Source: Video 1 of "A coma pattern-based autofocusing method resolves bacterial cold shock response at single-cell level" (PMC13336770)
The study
The authors build a reflection-based autofocus system and a water-cooled microfluidic stage, and use them to follow growth and division of single E. coli cells through a rapid temperature drop.

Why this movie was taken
It is the comparison run on a commercial microscope (Nikon Ti2) with its own autofocus unit (PFS) active throughout. E. coli (K-12 strain not stated for this movie) sit in the microchannels of a microfluidic chip fed with flowing medium. Imaging is phase contrast with no fluorescent marker; single panel, one of 20 imaged positions. Stage and objective are in an air-heated chamber at 37 °C until time 0, when the air heater and lens heater are switched off, the medium is replaced with 10 °C medium, and the chamber cools passively to room temperature over about 60 min. One frame per minute, 120 frames, -60 to 59 min. Printed labels give time, temperature and Z position (not defined in the caption). Images resized to 0.5 times; no scale bar.

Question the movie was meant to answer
How does imaging of the cells with a commercial autofocus compare before and during cooling of the sample?

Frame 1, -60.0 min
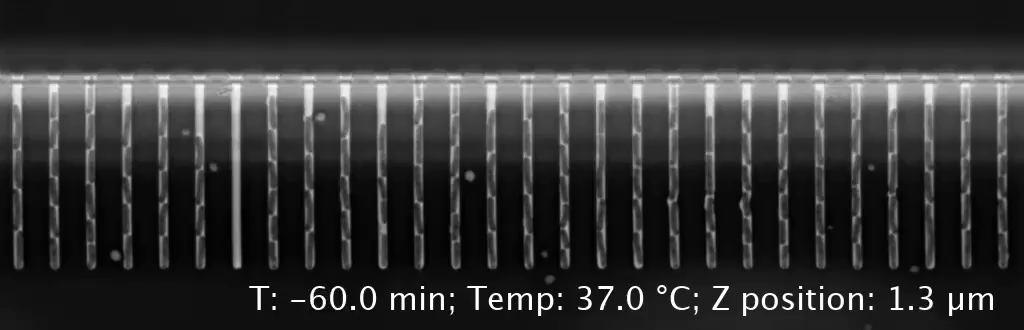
Each narrow channel holds a single-file lineage of E. coli, in which rods elongate, divide across the middle and push their relatives toward the end that probably opens onto the flowing medium. In chips of this kind, excess cells are usually washed away at that mouth, so a lineage can grow at a steady rate for many generations. Growth depends on nutrient uptake, ribosomes making protein, and coordinated wall synthesis and division, all of which are temperature sensitive. In other work, abrupt cooling of E. coli stiffens membranes, stabilises RNA secondary structure and stalls most translation initiation, until cold shock proteins such as CspA help restore it. The cooling here will be slower and passive, and the movie asks whether the cells stay in focus well enough to follow that response.

At 37 °C, an hour before cooling, nearly every channel is stacked with dense, phase-dark rods separated by bright gaps at their poles. The rods differ in length, as expected of a population at mixed cell-cycle stages. One channel appears empty, and several have cell-free space near the mouth that growth could fill. The sharp cell boundaries show that single cells can be told apart, but one frame cannot reveal their growth rate.

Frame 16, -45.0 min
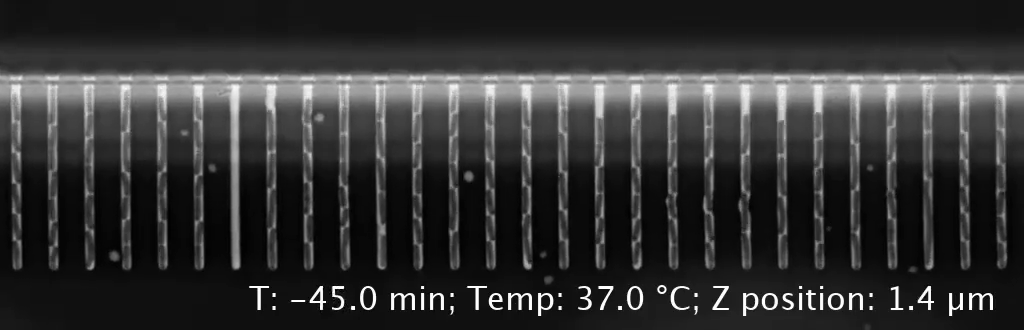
The lineages are growing steadily at 37 °C, and their growth drives cells out of the open mouths. In one channel the outermost rod closes most of the gap at the mouth within about five minutes, with the cell boundaries behind it moving the same way. A gap then reappears, probably because the outermost cell was shed into the flow, and the column refills it. Neighbours repeat this out of step, as expected of unsynchronised lineages, so changing mouth gaps do not mean stalled growth. This supports the earlier guess about which end is open.

If cells at the closed end stay put, that column lengthened by roughly 15% in five minutes, implying a doubling time near 25–30 min and active ribosome and wall synthesis. The empty channel gains no cells. The bulges in three adjacent channels stay fixed as cells move past, so they are probably wall defects rather than misshapen bacteria. Poles and new boundaries remain sharp, giving a usable baseline before cooling.

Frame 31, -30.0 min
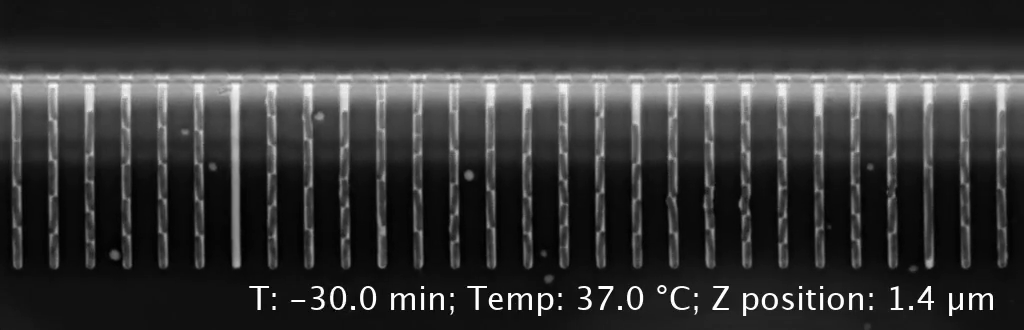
The lineages remain in balanced growth at 37 °C, with elongation, division and loss at the mouth turning over each column. In one mid-field channel, a gap covering about a fifth of the channel length at -42 min narrows steadily until the column nearly reaches the mouth at -35 min. Cell boundaries throughout the field move outward at a pace that doubles a column in about 27 min. As that column advances, its outermost rod gains a faint midcell line that becomes a clear boundary, consistent with septation; FtsZ-directed wall synthesis drives this process in *E. coli*. Growth is gradual but losses are abrupt: two channels over, a nearly full column at -35 min has a large gap by -33 min, probably because outer cells were swept into the flow.

Two innermost cells do not take part. In the third channel from the far end of the row (the end away from the empty channel), the innermost cell is undivided and more than three times the usual length. It does not lengthen from about -42 to -30 min, although the cell outside it grows by roughly 40% in that time, so elongation as well as division has stopped in this one filament. Four channels inward of the empty one (toward the field centre), a normal-sized innermost cell stays fixed behind a bright body while its outer relatives keep growing.

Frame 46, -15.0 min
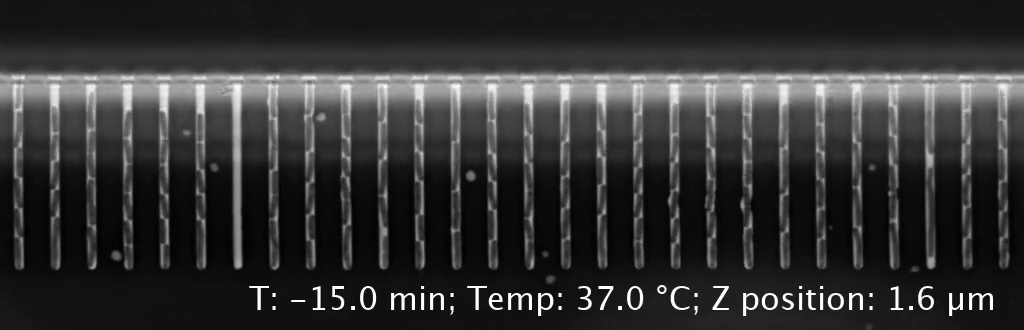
The *E. coli* lineages are still in steady 37 °C growth, with gradual elongation and abrupt loss at the mouth. Four channels from the empty one, toward the nearer end of the row, a lineage loses its outer cells by -22 min, leaving the outer quarter or so empty, then nearly refills the channel by -15 min. That is faster than the field as a whole, where columns double in about 26 min. A bright space grows behind its innermost cell over the same minutes, so the column probably slid outward slightly as well as growing, and refilling alone would overstate its growth rate. Two channels from the empty one on the same side, the outermost rod, undivided at -18 min, has a midcell boundary by -15 min, so division is keeping pace with elongation.

The column with the long, non-growing innermost cell behaves differently. Between -30 and -29 min its outer cell slides outward in one step, opening a bright break near mid-channel. The filament itself shifts slightly, then lies with its outer end fixed from -24 to -15 min. A growing cell of that length would have closed the break within minutes, so it is probably arrested or dead, although phase contrast cannot tell which. Elsewhere, poles remain resolved, preserving the pre-cooling reference.

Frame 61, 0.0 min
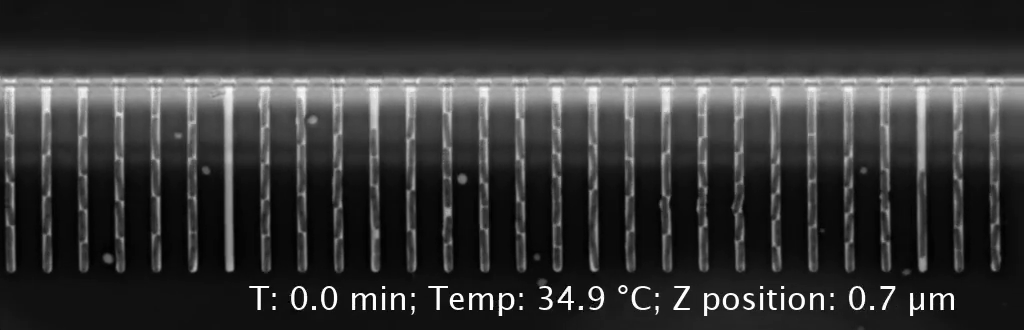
The lineages grow at 37 °C to the end of the baseline, and cooling has only just begun at the last frame. Three channels inward of the empty one (toward the field centre), the column loses its outer cells by -10 min, leaving roughly a sixth of the channel open, then nearly refills it by -2 min. Its cell boundaries move outward at a rate that doubles the column in about 30 min, slightly slower than the field-wide 27 min.

In the column with the suspected arrested filament, the outer segment leaves between -8 and -2 min, while the filament's outer end stays near mid-channel. That strengthens the case that this cell is arrested or dead: a growing cell would have advanced into the space.

By 0 min the temperature reads 34.9 °C. A drop of 2 °C should slow growth only modestly, and one frame cannot show it. Six channels inward of the empty one, two adjacent cells part around 0 min and a bright gap opens between them, so cells in a column can be pulled apart without dying. The Z reading falls about 1 µm and the field shifts sideways, probably from thermal contraction, but cell boundaries remain resolved.

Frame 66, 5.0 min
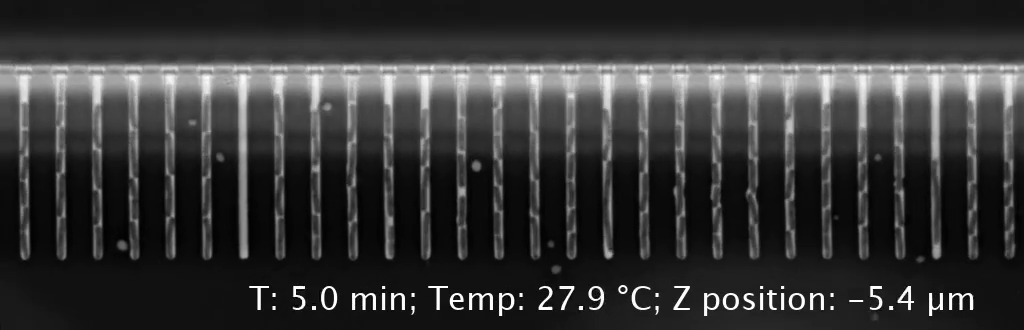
The lineages are still growing as the reading falls from 34.9 to 27.9 °C. In the channel next to the empty one, toward the field centre, cell boundaries move steadily outward, the outermost rod is lost between 3 and 4 min, and the remaining column keeps advancing. Across the field, boundaries advance at a pace that doubles a column in 28–29 min, against 26–27 min before cooling, so growth has slowed by less than 10%. In other work, cooling across this range slows *E. coli* growth roughly as it slows its enzymes and ribosomes [PMC7940435], with the translation block appearing after shifts below about 20 °C [PMC6511841], so these cells probably still translate normally.

Many columns lose their outermost cells almost together. About 6 of 25 end clearly short of the mouth at 0 min and about 18 at 5 min, whereas before cooling the number stayed near 6–12. Growth is too little changed for slow refilling to explain this, so disturbed flow or pressure at the medium switch probably pulled cells out. The gap between two separated cells six channels inward of the empty channel widens to 4 min, as such tugging might do. The suspected arrested filament still does not advance. Boundaries remain readable, though softer by 5 min, while Z falls about 6 µm, probably the autofocus compensating for thermal drift.

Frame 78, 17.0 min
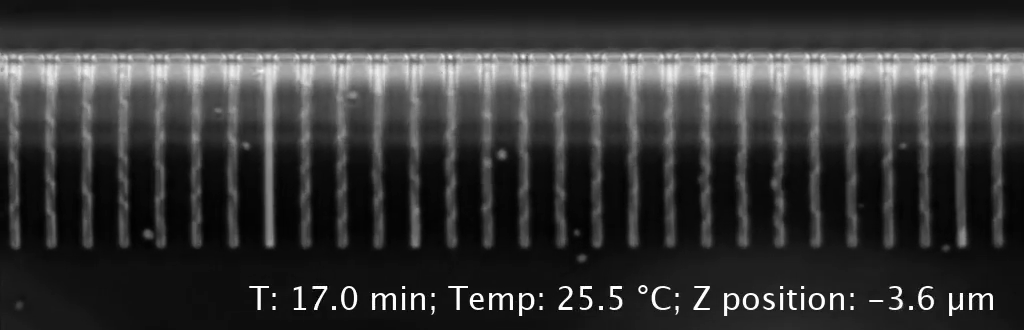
The lineages keep growing as the reading falls from 27.9 to 25.5 °C, and their growth now slows measurably. Moving cell boundaries in 24 columns give doubling in about 31 min from 5 to 10 min and about 35 min from 10 to 17 min, against 26–27 min before cooling. The decline is smooth and shared, and no growing lineage halts, as expected when enzymes and ribosomes cool together; it argues against translation having stalled. The wave of empty mouths is brief: about 18 of 25 columns end short at 5 min and about 8 by 8 min, as surviving cells grow outward and refill the space. In the channel beside the empty one, toward the field centre, the column sheds outer cells again near 13 min and advances by 17 min. The suspected arrested filament still does not refill its channel.

Poles and septa soften across all channels together, most clearly from about 9 min, and the cells come to look wavy. This is defocus, not a change in cell shape. Cell boundaries can still be traced as oblique marks, but faint new septa can no longer be timed well. Z reverses from -6.3 to -3.6 µm as the blur deepens. The autofocus may be holding its reflective interface while cooling optics shift the imaged plane off the cells, so my earlier reading of successful compensation no longer holds.

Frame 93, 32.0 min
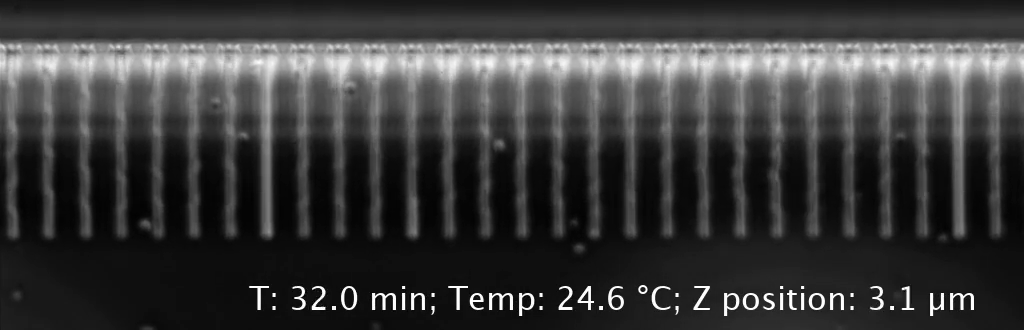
The lineages keep growing and shedding cells as the reading settles from 25.5 to 24.6 °C. Blurred cell boundaries still drift steadily toward the mouths in all the other occupied columns, giving doubling in about 38 min from 17 to 24 min and about 41 min from 24 to 32 min. Growth has therefore slowed by roughly a third from 37 °C without stopping, as expected well above the temperatures at which *E. coli* translation usually stalls. Two channels toward the field centre from the suspected arrested filament, a lineage loses its outer cells between 22 and 24 min and reaches its mouth again by 30–32 min, at the same pace as its neighbours.

The suspected arrested filament leaves its channel. The narrow bright space already present at its closed end widens abruptly at 19 min as the whole cell slides outward, then holds. Between 28 and 31 min the cell slides out and the channel is left empty. Its length changes little during the slide, so passive exit is likelier than lysis. Four channels inward of the originally empty one, the innermost cell is still fixed behind its bright body, as it was at 37 °C, so that non-growth is not a cold effect; its outer relatives keep advancing.

Defocus deepens as Z climbs to 3.1 µm. It hides most new septa, so missing boundaries are not evidence of blocked division.

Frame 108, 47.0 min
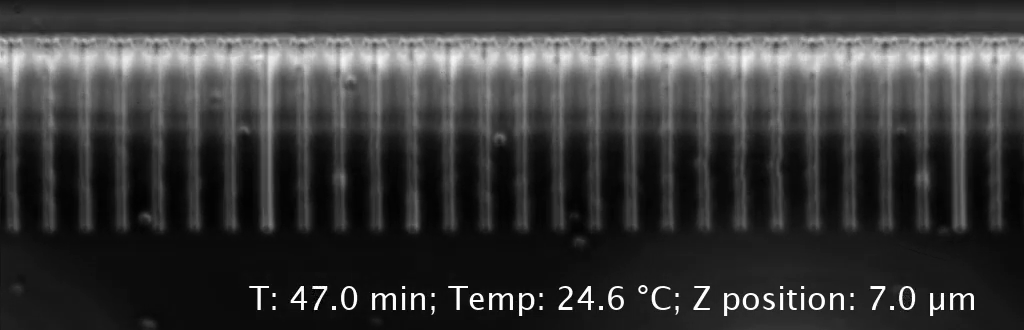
The *E. coli* keep elongating through this stretch, more slowly than before. Single frames show little more than paired lines, but blurred cell boundaries still creep outward from minute to minute, giving doubling in about 45 min, a little over half the 37 °C rate. In other work, growth follows an Arrhenius-like slope in the ordinary temperature range because metabolic enzymes and ribosomes slow alike [PMC7940435], and this fits that pattern better than arrest. New boundary-like bands appear inside a few cells from about 37 to 45 min, so division probably continues, although defocus makes single events uncertain. The reading stays at 24.6 °C.

The channel vacated by the suspected arrested filament and the originally empty one remain uniformly bright, with no sign of recolonisation. In the column beside the vacated channel, toward the field centre, outer cells are lost by 41 min; at 43 min a bright patch appears in a single step while the mouth end fills again. The outer cells probably slid outward together and left a gap above the innermost cell. A similar patch appears just as suddenly at 47 min, two channels inward of the original empty channel. Sliding explains both better than lysis, which remains possible.

Z climbs to 7.6 µm by 46 min, then drops to 7.0 at 47 min, despite the steady temperature reading; the objective or chip may still be equilibrating.

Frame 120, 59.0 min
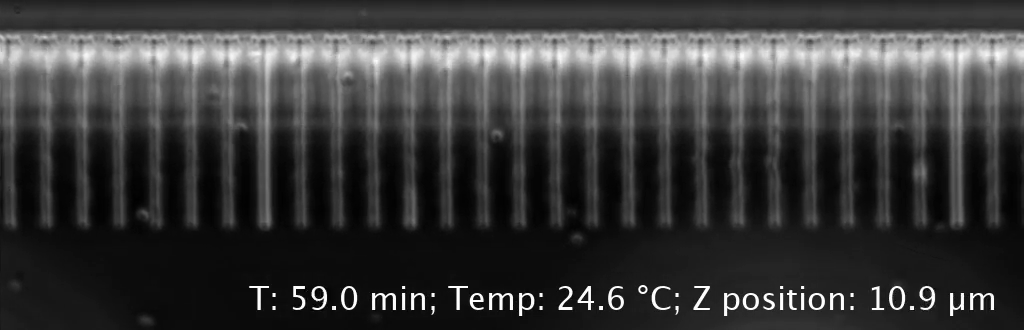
The *E. coli* are alive and still growing slowly at a steady 24.6 °C. Blurred cell boundaries go on drifting toward the mouths in nearly every occupied column, giving doubling in roughly 50–65 min, about half the 37 °C rate or slightly less; heavy blur makes this the least certain estimate. Two channels inward of the originally empty one, the bright patch stays in place, fades from about 53 min and is faint by 57 min. Growth of the innermost cell into the space between separated neighbours is the likely reason. The similar patch beside the vacated channel persists, so field-wide defocus alone is a weaker explanation. Neither empty channel is recolonised.

Slower enzymes and ribosomes lengthen the cell cycle at this temperature; in other work, growth stops and bulk translation is blocked only after abrupt shifts below about 20 °C [PMC6511841]. Continued elongation in these lineages argues that no such block occurred here, though nothing in the images reports translation directly. Septa and poles can no longer be read cell by cell, so division times and cell sizes are lost. Z jumps 2 µm between 47 and 48 min, then creeps to 10.9 µm without restoring focus. The cells could be followed through division before cooling, but after it only their overall advance can be followed.

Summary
Each channel holds a single-file *E. coli* lineage in which wall synthesis elongates the rods, septation divides them, and growth pushes excess cells out of the open mouth into the flowing medium. From -60 to 0 min at about 37 °C, columns lengthened gradually and lost outer cells abruptly, out of step with one another. Cell boundaries moved outward at a pace that doubled a column in about 26–27 min. Two innermost cells did not grow: a long filament in the third channel from the far end of the row, which stopped elongating near -45 min, and a normal-sized cell fixed behind a bright body from the first frame.

As the reading fell to 27.9 °C by 5 min, growth slowed by less than 10%, while many columns lost their outermost cells around the medium switch and refilled by about 8 min. Doubling then lengthened smoothly: about 33 min at 5–17 min, 40 min at 17–32 min, 45 min at 32–47 min and roughly 50–65 min at the end, at a steady 24.6 °C. No growing lineage visibly halted. That fits enzymes and ribosomes slowing together [PMC7940435] rather than the growth stop that follows abrupt shifts below about 20 °C [PMC6511841]. The late rates come from blurred boundaries and are less certain, and the cells' own temperature may lag the reading.

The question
The movie answers clearly for this position. Before cooling (-60 and -30 min), poles and septa are sharp, so growth and division can be followed cell by cell. Focus softens within 5 min, when boundaries are still readable and Z has fallen to -5.4 µm, and is clearly failing across all channels by about 9 min. By 32 min most new septa are hidden, and by 59 min single frames show only paired lines, with Z at 10.9 µm. The advance of whole columns stays measurable from successive frames, but individual divisions and cell sizes do not. The commercial autofocus therefore did not keep the cells in focus, even after the temperature reading settled. The paper's companion movie on its own microscope keeps cell outlines sharp down to 14 °C, so cooling need not cost focus. The cause here is only partly answered: thermal changes in the optics or chip are probable, but this movie cannot separate them or represent all 20 positions.

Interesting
1. One innermost cell grew into a filament more than three times the usual length, stopped elongating near -45 min at 37 °C, and slid out of its channel between 19 and 31 min. The cells outside it kept growing for a time. It may have been arrested or dead, with passive exit likelier than lysis. Confidence in non-growth is high; the cause is unknown. A membrane-integrity dye and a translation reporter at constant 37 °C would separate these states.

2. Columns ending short of their mouths rose from about 6 to 18 of 25 between 0 and 5 min, around the medium switch, then fell to about 8 by 8 min. Disturbed flow or pressure probably stripped outer cells, because growth had hardly slowed. Confidence is moderate. Switching to 37 °C medium, then cooling without a switch, would test this.

3. Bright gaps opened between neighbouring cells in single steps, in focus around 0 min and again, blurred, at 43 and 47 min; one faded by 57 min. Outer cells probably slid outward together, and growth then closed the space. Lysis is possible but less likely. Confidence is moderate for the focused case and low for the blurred ones. In-focus imaging with a cytoplasmic fluorescent protein and a membrane dye would distinguish these.

